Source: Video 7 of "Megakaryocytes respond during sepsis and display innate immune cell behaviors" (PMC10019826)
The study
The authors count megakaryocytes (the precursors of platelets) in blood and organs of sepsis patients, and use cultured cells to test how megakaryocytes behave when exposed to bacteria and bacterial products. Meg-01 is a human megakaryoblastic leukaemia cell line; the paper gives its cell size as 15 to 75 µm.

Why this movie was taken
It is part of the tests of how Meg-01 cells and bacteria behave when kept together. Meg-01 cells are co-incubated with live E. coli and filmed by time-lapse in a single bright-field view. The text says the E. coli in this time-lapse work were stained with pHrodo (a dye that fluoresces red in acidic surroundings), but no fluorescence is shown in these greyscale frames. The caption says the bacteria are seen as small rods. Stated duration 4 hours, 181 frames; no clock or scale bar is visible in the first and last frames. The file number points to Video 7, but Video 8 is a similar co-culture, so a swap cannot be fully excluded.

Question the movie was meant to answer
What do the Meg-01 cells and the bacteria do over time when cultured together, and does either affect the other?

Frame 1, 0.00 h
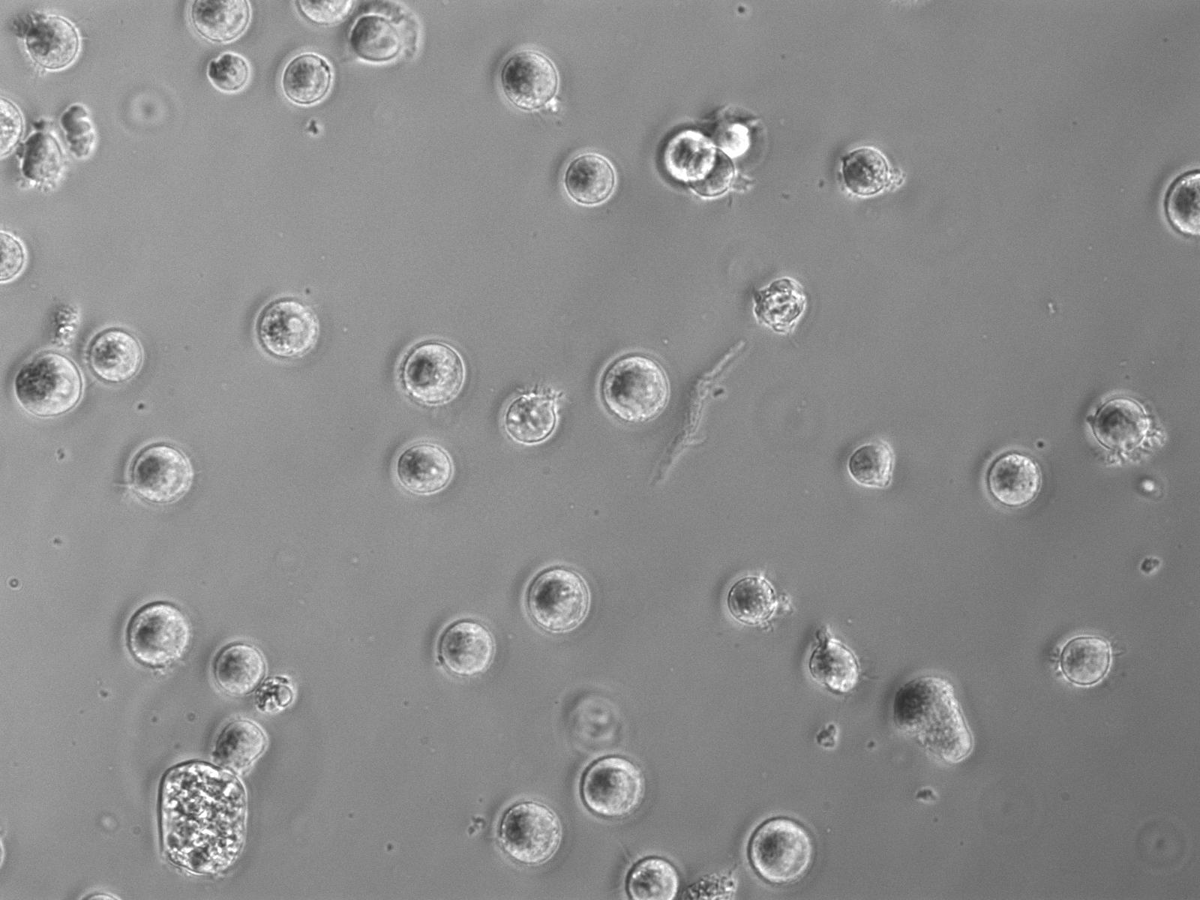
Meg-01 cells are leukaemic relatives of megakaryocytes, the marrow cells that enlarge, become polyploid and shed platelets. They grow mostly in suspension, and in other work they extend processes and release platelet-like particles. Megakaryocytes also carry innate immune receptors such as TLR4, which detects E. coli lipopolysaccharide. The co-culture asks whether these cells bind, engulf or kill live bacteria, and whether bacterial growth, which can double numbers in well under an hour in rich medium, harms the cells instead.

At the start the Meg-01 population looks sparse and largely intact: most cells are round, smooth-edged and barely spread, consistent with weak adhesion. They are not uniform. Several bear fine spikes or tufts of blebs, often on one side, which could be filopodia, early platelet-like shedding or stress. One very large cell is packed with coarse granules or vacuoles, and another is large and elongated; a few small, crumpled cells and loose fragments are probably dying cells and their remains. These features already exist, so they cannot be credited to prolonged bacterial exposure.

Bacteria are scarce, if resolved at all. An E. coli rod should be roughly a tenth of a cell's width, and the scattered specks cannot be separated from debris. No uptake can be claimed yet.

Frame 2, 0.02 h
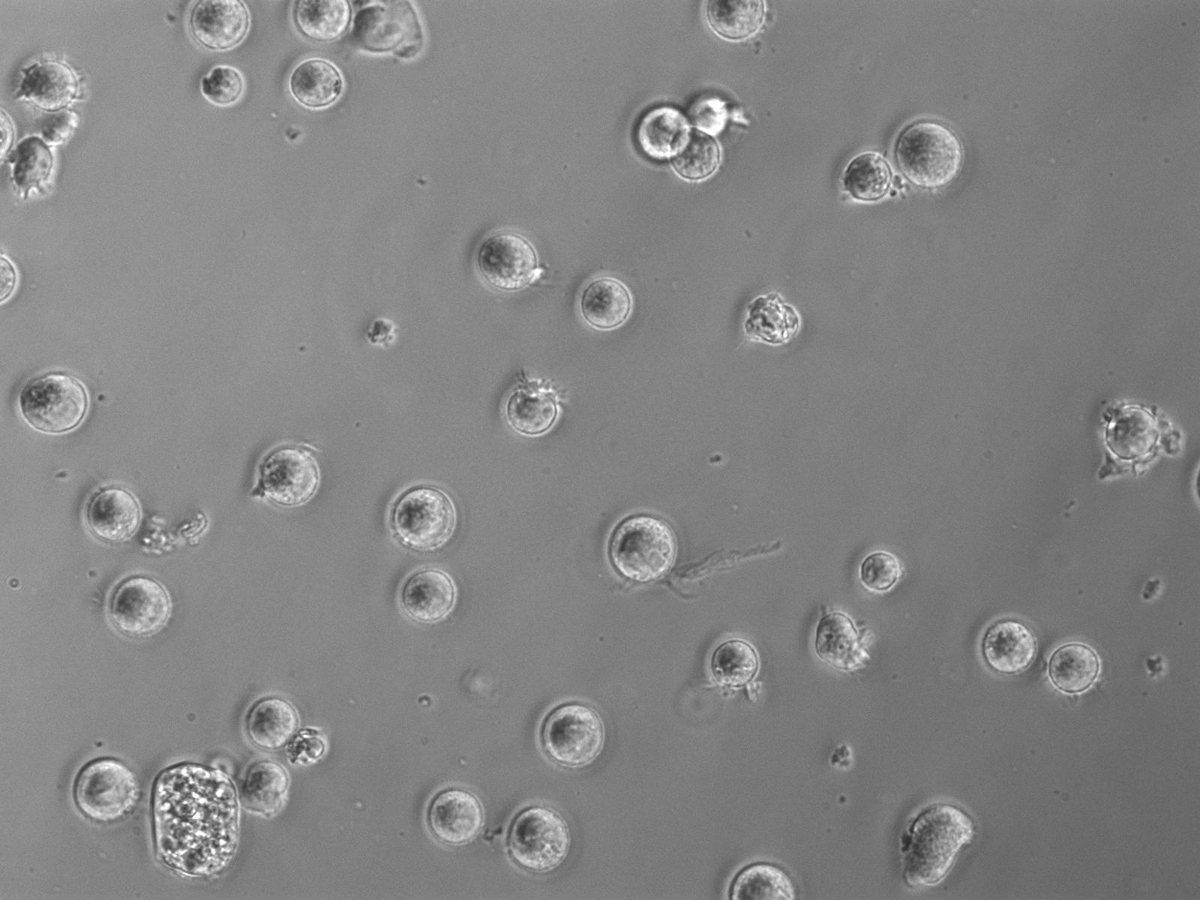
The Meg-01 population is being sorted by how firmly each cell is attached, not by directed migration. Many smooth, round cells shift the same way by about two cell diameters in little more than a minute, largely keeping their spacing, and a loose debris strand travels and swings round with them. Crawling could not produce this, so fluid movement or settling after the cells were loaded is the likely cause.

Other cells hardly move: the large granular cell, the crumpled cell, and several cells bearing spikes or blebs. Some tufts may therefore be holding cells to the substrate, although at least one tufted cell drifts, so this is only a trend. Cell pairs formed by this drift are chance contacts.

One drifting cell now shows a pointed protrusion and fine threads, but rotation could have exposed existing ones. Rod-shaped bacteria remain unresolved, and there is no visible uptake, growth or host-cell injury.

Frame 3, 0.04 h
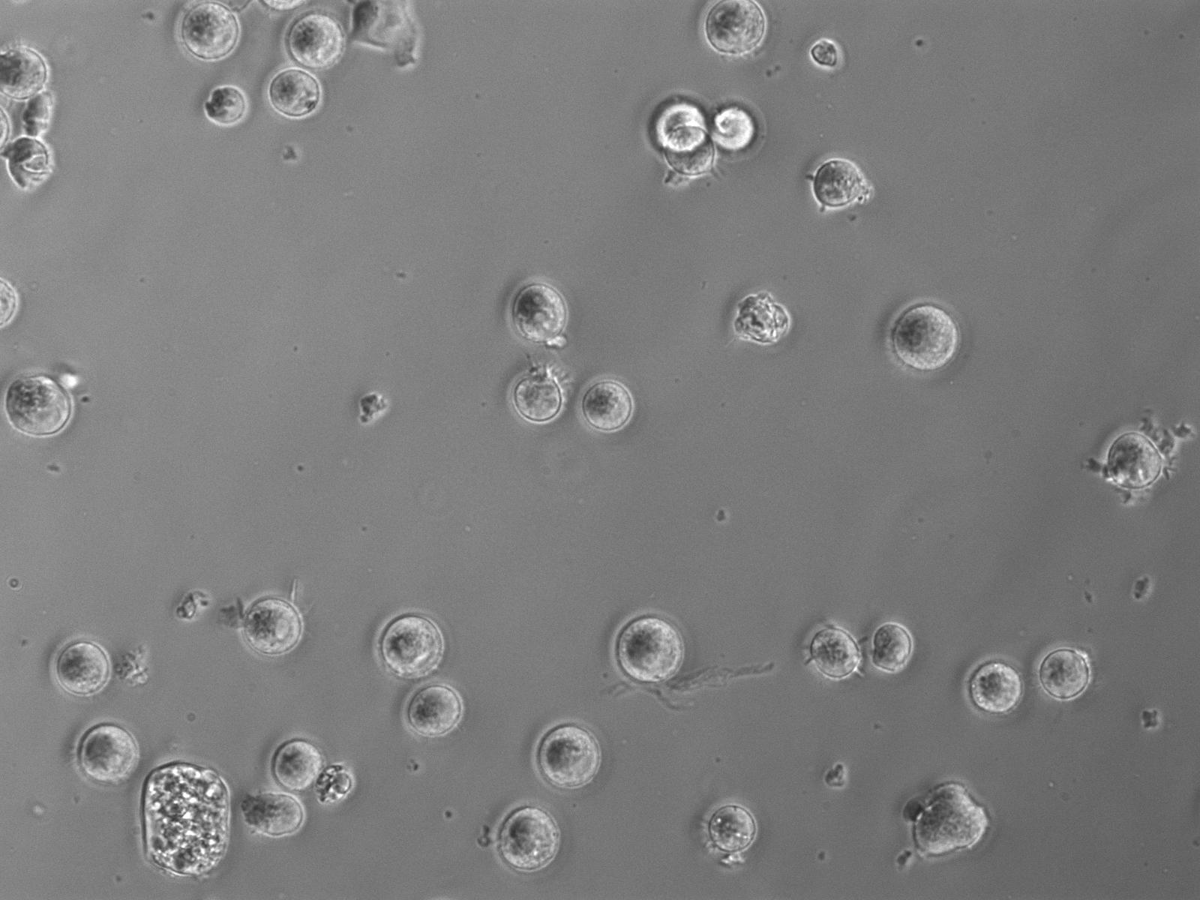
The Meg-01 population is still being moved passively, and attachment still decides which cells stay. Most smooth, round cells again shift in the same general direction within about a minute, by roughly one and a half to three cell widths, and the loose strand travels with the smooth cell beside it. A few smooth cells toward the lower edge already hardly move.

One chance pair makes the contrast clear: the large smooth partner is swept away while the smaller, debris-bearing cell stays nearly in place. The crumpled, coarsely granular and spike-tufted cells also hold their ground. This supports tethering by surface projections, although a tufted cell lower in the field appears to drift, so tufts alone do not guarantee anchorage. The three-cell cluster rearranges and its cells partly overlap, so these contacts are loose.

Several cells show altered fringes or newly visible threads, and the large elongated cell looks broader and more angular. Rolling could explain much of this, though active membrane remodelling is possible. Rods remain unresolved, so neither bacterial growth nor uptake can be judged.

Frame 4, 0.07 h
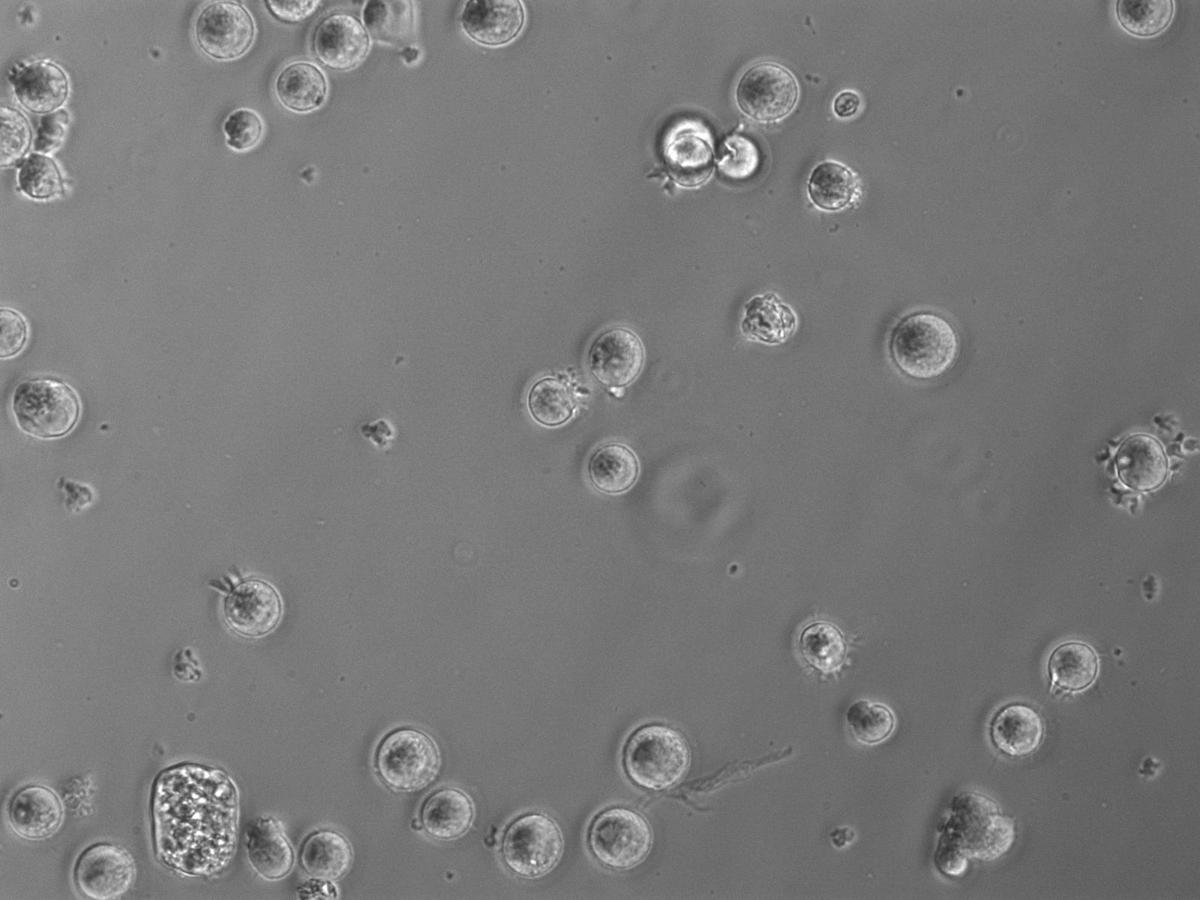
The Meg-01 population is still drifting passively, and the attached cells now look tethered at points rather than spread flat. Most loose cells shift by one to two cell widths, and the strand again travels with its smooth companion. One tufted cell near the middle stays nearly in place while its tuft swings from top to side, and a spike-bearing cell on the left shows similarly rearranged projections. They are probably swivelling on a few adhesion points, although projections could also have been remodelled.

The spiky member of one pair holds its place as its smooth partner is swept off. Yet the tufted cell near the lower edge has left the view, and two large smooth cells barely move, so surface texture predicts anchorage less well than my earlier notes implied.

The large angular cell turns lobed, with a bright rounded bulge. Blebbing is possible, but it is also blurred, so it may have lifted or rolled. No rods are resolved, so nothing here can be attributed to bacteria.

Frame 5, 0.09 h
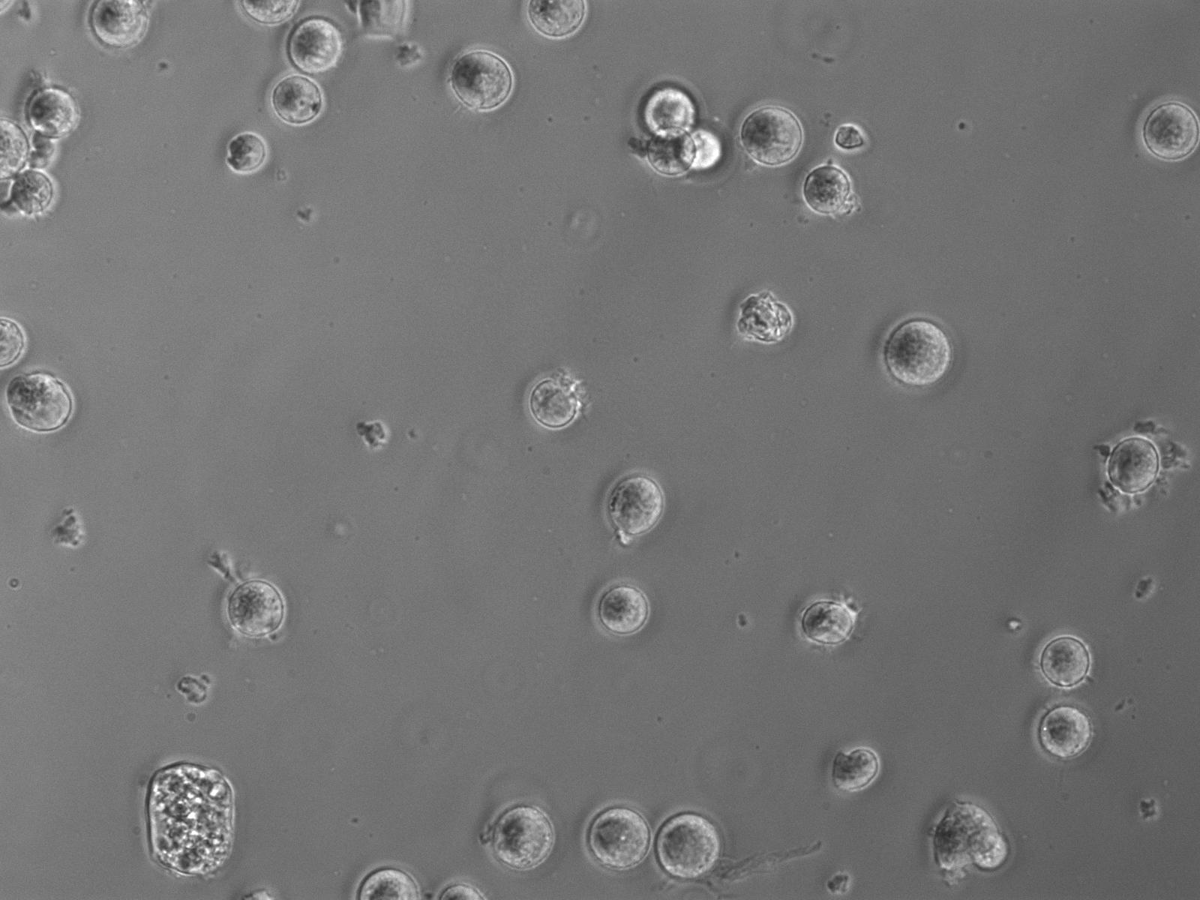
The loose Meg-01 cells are still being carried passively, but unequal travel suggests that weak contacts slow some of them. Two cells near the centre move together by about two and a half cell widths, whereas the tufted cell beside them stays put and keeps its tuft on much the same side. Several lower-edge cells leave the view, yet two smooth ones there barely move, so adhesion need not involve visible projections. The strand-bearing cell drifts into contact with one of them, a chance encounter.

One central drifter keeps a small bleb at its lower pole, and its surface now tapers toward it. The bleb therefore belongs to this cell; early protrusion, stress or a changed viewing angle could explain the taper. A spiky cell has become oval, perhaps by tilting or contracting. The lobed cell is sharper and its bulge persists, so blur alone did not create it.

Bacterial rods remain unresolved, with no evident uptake or lysis.

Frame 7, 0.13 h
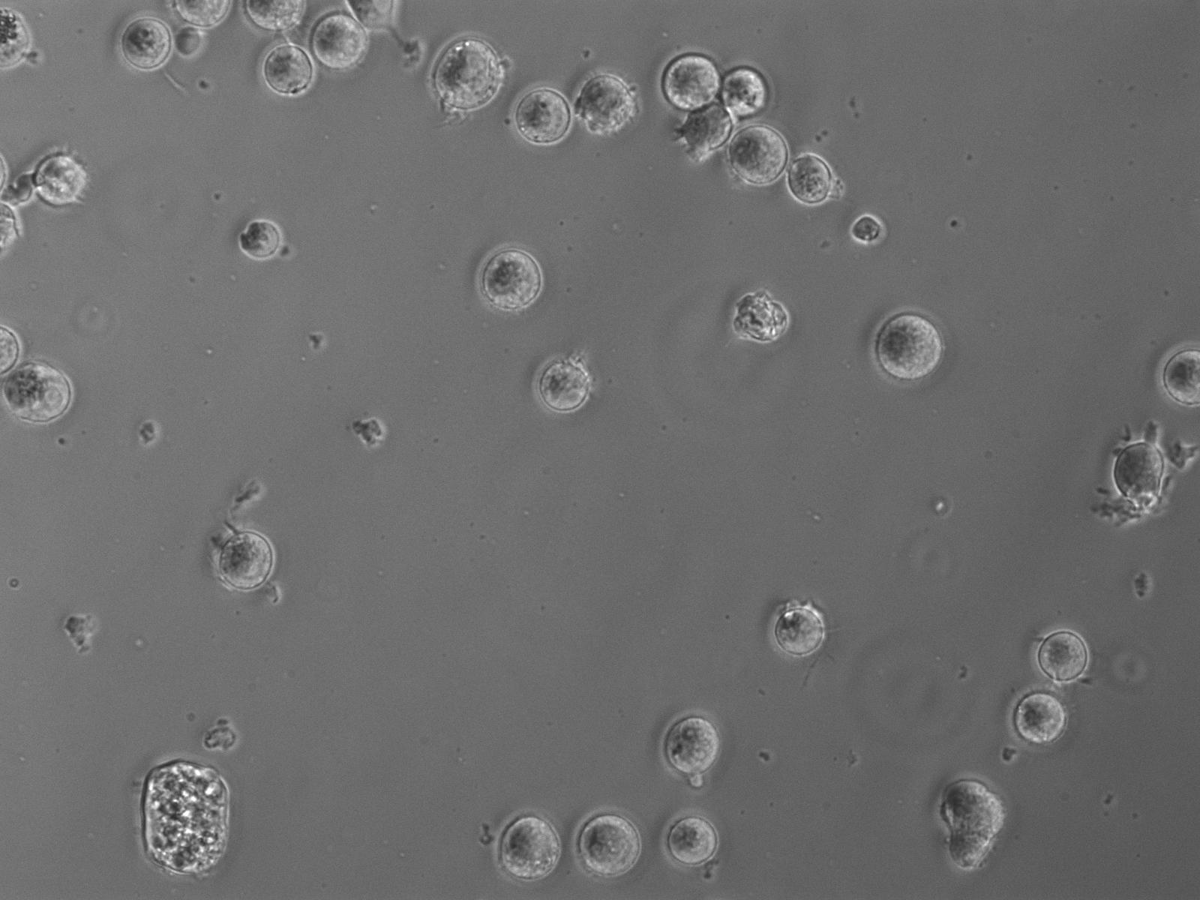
Contact with anchored neighbours now catches some drifting Meg-01 cells. A large smooth drifter beside the three-cell cluster comes to rest between it and a tufted cell, forming a chain. The two bright cells of the cluster drop into the same focal plane as the rest, so they have probably settled onto the floor. Elsewhere loose cells still travel several cell widths, and new ones enter from the upstream edge.

The central drifter has lost the taper I noted but keeps its bleb, favouring a changed view or transient deformation over sustained protrusion. The oval spiky cell looks round again with fine threads trailing from it, so tilting is likelier than contraction.

A cell on the left, bearing a stringy appendage, moves nearly a cell width against the drift. Tether recoil, active pulling or a local eddy could explain this. The lobed cell becomes smoother and bean-shaped, its bright bulge gone; rolling or bleb retraction would fit. Bacterial growth and uptake remain unjudgeable.

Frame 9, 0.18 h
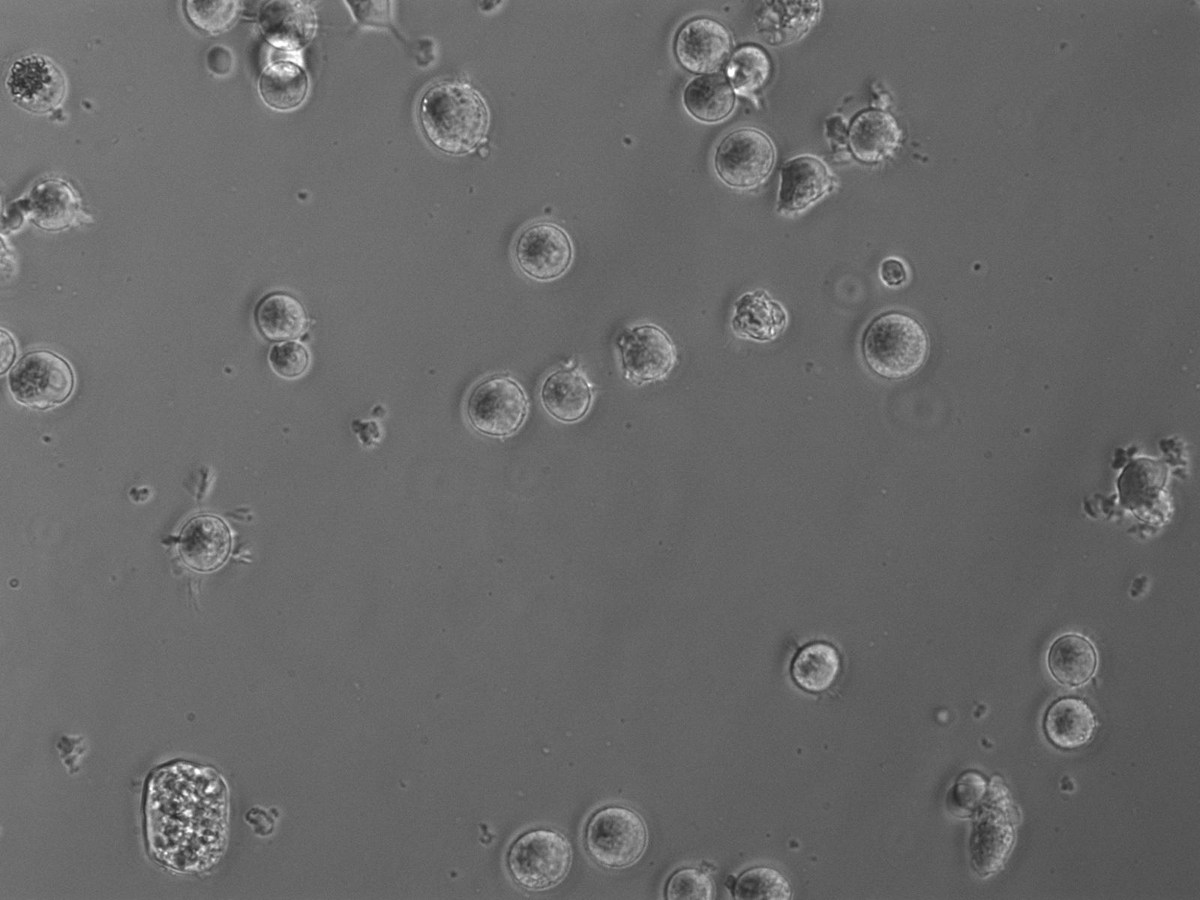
Passive drift still moves the loose Meg-01 cells, and contact with a tethered neighbour again stops one. A large smooth drifter reaches the tufted central cell, then slows and settles beside it without sticking tightly. A spiky cell travels more than four cell widths past them, so projections alone do not anchor a cell. The larger cell now touching the small dark one on the left was also probably carried there.

The spiky cell beyond that pair creeps sideways through both steps, with finger-like pieces now fanned around it. Sustained movement makes a single tether recoil less likely; pulling on adhesions or rolling could explain it. Those pieces could be projections, debris or clumped bacteria.

The chain's tufted end cell becomes wedge-shaped within about a minute, perhaps by tilting or contracting. The bean-shaped cell becomes lumpy beside a new round bulge, consistent with renewed blebbing, rolling or an arriving small cell. Single rods remain unresolved, so none of this can be credited to bacteria.

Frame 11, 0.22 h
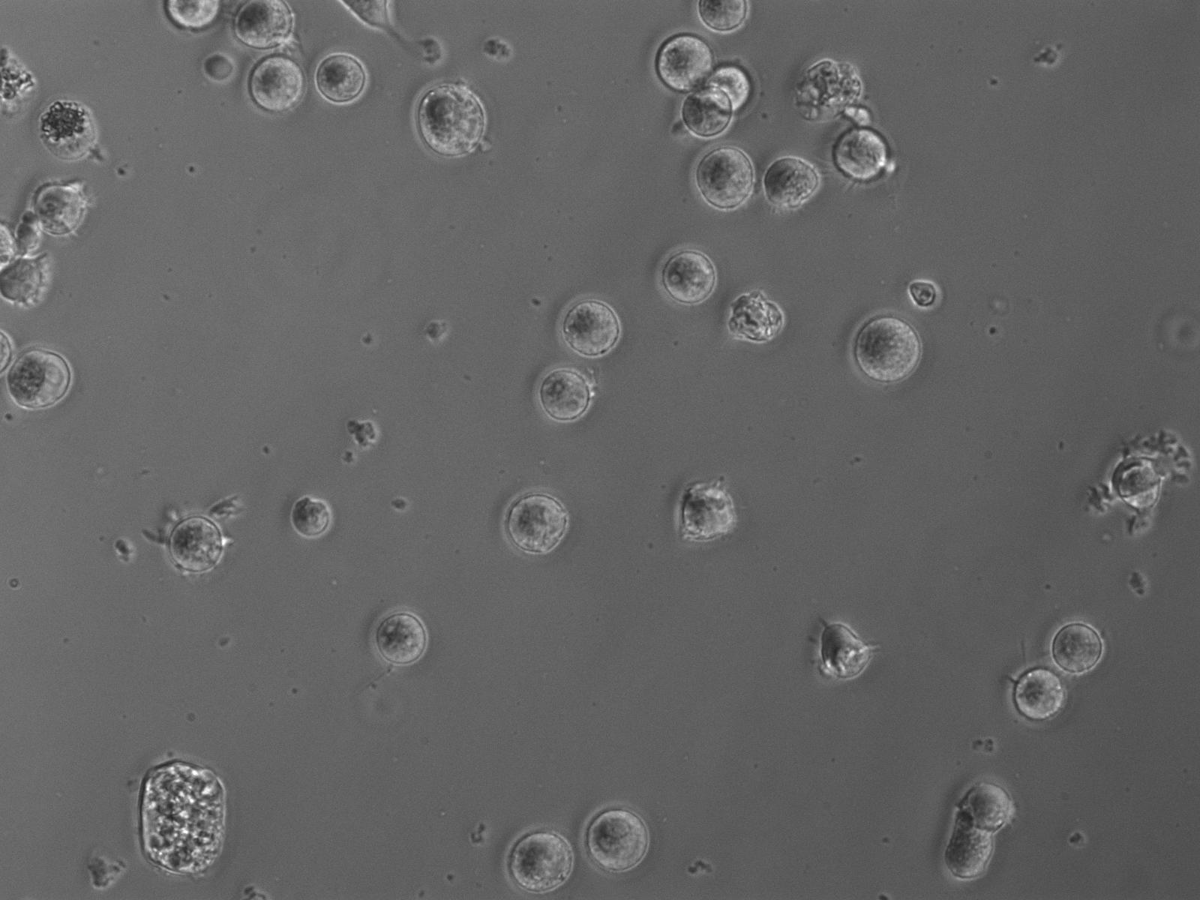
Short-lived, weak contacts still govern which drifting Meg-01 cells stop. The smooth cell resting by the tufted central cell is swept off and another takes its place, confirming a loose hold. The departing cell then almost stalls with no neighbour touching it, while the larger member of a separating pair keeps its speed, so the slowing is local, probably from floor contact. The large coarse-surfaced drifter also slows beside a tethered cell.

One nearly stationary round cell turns angular over both steps, with pointed projections. Cortical contraction around adhesion points, or extension of processes, would fit, though tilting is possible. The chain's wedge-shaped cell has rounded up again, so its deformation was reversible or a changed view. The bean-shaped cell's bulge now looks like a distinct round cell or lobe, weakening rolling alone as the explanation.

The pieces around the left spiky cell rearrange and some sit apart from it, favouring debris or clumps over projections. They are too long for ordinary single rods, so bacterial binding remains unproven.

